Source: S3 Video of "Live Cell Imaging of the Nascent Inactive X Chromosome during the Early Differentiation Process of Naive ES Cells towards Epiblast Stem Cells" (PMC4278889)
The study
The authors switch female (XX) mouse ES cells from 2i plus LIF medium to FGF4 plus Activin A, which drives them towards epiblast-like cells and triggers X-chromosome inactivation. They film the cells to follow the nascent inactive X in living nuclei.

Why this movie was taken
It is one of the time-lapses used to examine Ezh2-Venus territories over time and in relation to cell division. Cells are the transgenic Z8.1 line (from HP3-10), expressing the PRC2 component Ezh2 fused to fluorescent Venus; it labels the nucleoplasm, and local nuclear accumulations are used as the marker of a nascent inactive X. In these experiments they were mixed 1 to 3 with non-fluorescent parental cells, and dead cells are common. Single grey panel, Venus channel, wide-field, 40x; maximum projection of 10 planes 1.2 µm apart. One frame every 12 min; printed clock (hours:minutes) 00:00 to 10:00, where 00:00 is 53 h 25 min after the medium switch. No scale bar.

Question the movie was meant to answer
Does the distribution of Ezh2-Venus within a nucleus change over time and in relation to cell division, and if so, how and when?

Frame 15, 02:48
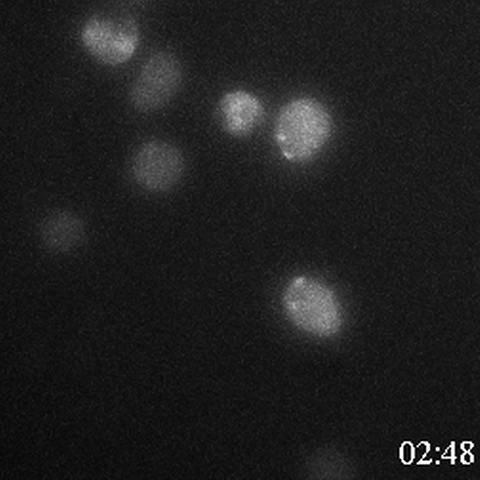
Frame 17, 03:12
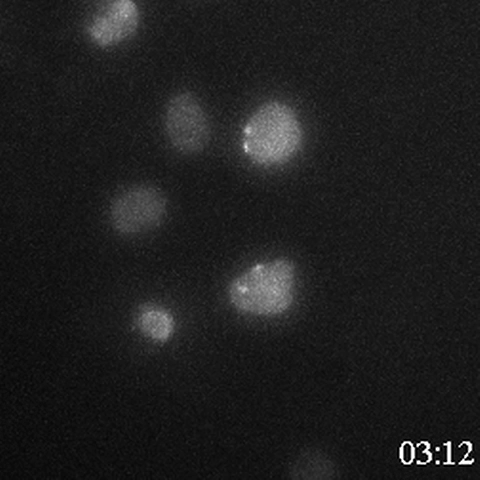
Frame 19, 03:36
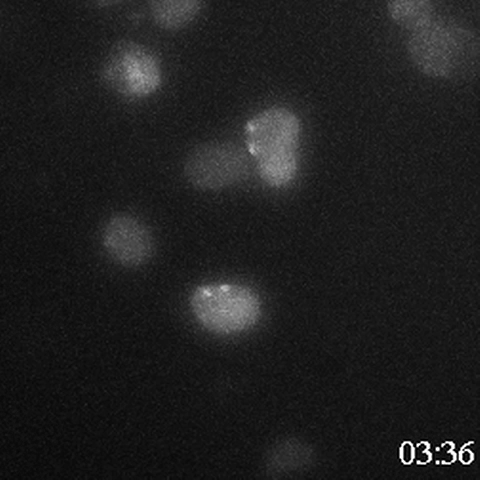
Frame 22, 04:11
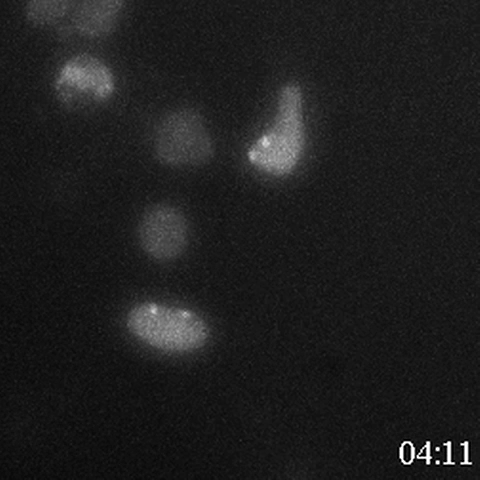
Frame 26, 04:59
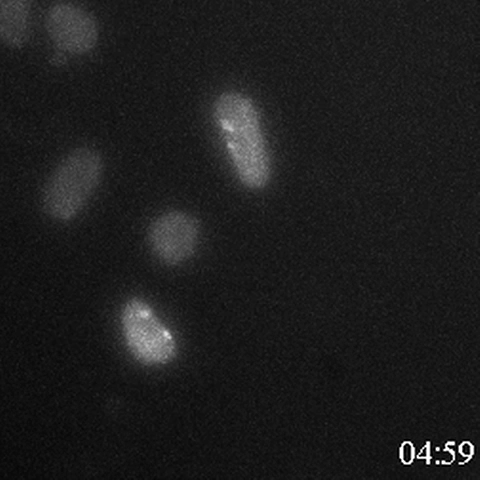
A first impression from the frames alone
Foci keep strengthening for hours after they return, within one interphase. Seen: foci are small and barely above the grain at 02:11-02:36, clear at 03:12, and among the brightest objects in the field by 05:24-06:00, in both sisters and through many shapes and orientations. Inference: PRC2 loading is progressive, not all-or-none, possibly a read-write gain as H3K27 methylation or Xist coating builds. If each division resets it, occupancy would follow a sawtooth and cycle length would limit the level reached. Caution: as nuclei flatten, out-of-focus nucleoplasmic light falls and raises contrast; the brightest foci also clip.

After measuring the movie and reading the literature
Polycomb spots on inactive X strengthen during interphase
After cell division the fluorescent Ezh2 spots marking the future silent X chromosomes come back faint and become about two to three times stronger over the next few hours in both filmed daughter cells, as the source paper itself reports in words.

When a female stem cell begins to silence an X chromosome, the Polycomb enzyme Ezh2 gathers on it and, tagged with Venus, appears as a bright nuclear spot. The cell filmed here has two such spots and divides at the start; its two daughters can be followed for about eight hours. The first reader noted that the spots return faintly and strengthen for hours.

That is in the pixels in 2 of 2 sisters, from one division. I integrated each focus over its local surroundings. In the first hour the measurement gives values near zero. Foci appear at about 02:11. The upper nucleus then goes from about 2,650 units (frames 12-16) to 7,070 (27-31) and 9,360 (32-42), or 1.0 to 2.9 per cent of projected nuclear signal. The lower goes from 2,800 to 5,250, then levels off. Background is constant, nuclear brightness and the light beside the foci show no significant trend, and nuclear edges did not sharpen nor did the spots narrow. Clipping only hides part of the rise. An inert marker and raw stacks, which would settle it, are not available.

The rise is not a steady climb. The upper nucleus sits at one level until about 4.4 hours after anaphase and then jumps to another, more sharply than simulated ramps do. The lower does not: a ramp fits it as well. A second loading step therefore rests on one nucleus.

Other movies give mixed support. In S2 both daughters of the second division gain over about two hours, but after the first division one rises early and stays flat, and the other gains late in absolute signal without a rise in fraction. One S4 daughter shows no clear trend; S5 could not be segmented cleanly, S1 is crowded, and S6 as decoded ends too early.

The proposed causes, methylation feedback or growing Xist coating, are untested, since only Ezh2-Venus is imaged. So is the sawtooth, because no complete second cycle is visible here.

Most important, the authors already say this. The title of Figure 3, whose panel B is this movie, states that recruitment is lost in mitosis and 'restored progressively during interphase', and the Results state that territories 'often gained in intensity during progression of the cell cycle'. Figure 4A adds that a territory can also fade. None of the figures viewed plots intensity over time, so what is left is a measured curve for two nuclei. The finding is real and already reported; interest is low.

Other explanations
1) Nuclear flattening raising contrast (about 10% as main cause). For: upper median falls about 10% early and area grows. Against: background-subtracted foci rise 2.7x and 1.9x, and during the upper's doubling area (3370 to 3490) and median (90 to 90) barely move.
2) Focus, orientation or territory compaction (about 15% as a contributor, perhaps to the upper's jump). For: wide-field, 1.2 µm planes, foci at the rim. Against: edge sharpness unchanged, foci not narrower, high level kept about 3 h through many shapes. Raw stacks are needed.
3) Display scaling, bleaching or drift (under 5%). Against: background 24-26 grey levels, medians stable.
4) Rising Ezh2-Venus expression (about 10% contributor). For: upper total rises about 12%; in one S2 daughter absolute focus signal rose while its fraction did not. Against: in the main movie the fraction about doubles.
5) S-phase-linked loading or X replication: cannot tell.

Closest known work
PMC4278889 (opened): the source paper, same cells, same statement; what remains is only a measured curve for 2 nuclei. PMC12431858 (opened, passages): Xist RNA and associated proteins leave the inactive X in mitosis while H3K27me3 is retained; bears on the reset, not a live PRC2 loading course. PMC6484225 (opened, passages): CIZ1 and inactive X relocation in S phase linked to Polycomb mark maintenance in fibroblasts; fixed staining, not live Ezh2 gain. PMC12862363 (abstract only): CIZ1 assemblies, like Xist, released in prometaphase under AURKB. Searches 19, 20, 21 and 24 listed no other live Ezh2 time course on the inactive X.

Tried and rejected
A global threshold of focus pixels was noisy and merged the upper nucleus with a neighbour in frames 15-21; replaced by adaptive threshold and local-ring integration. Frames 7-10 served as the null and gave values near zero. Flattening, clipping, drift and defocus were rejected as main causes. The claim that both sisters show two levels was narrowed to one after simulated autocorrelated ramps. S2 gives mixed support, S4 no trend, S5 could not be segmented cleanly. The upper nucleus loses contrast after frame 43 as its median rises; those frames were not used for the gain.

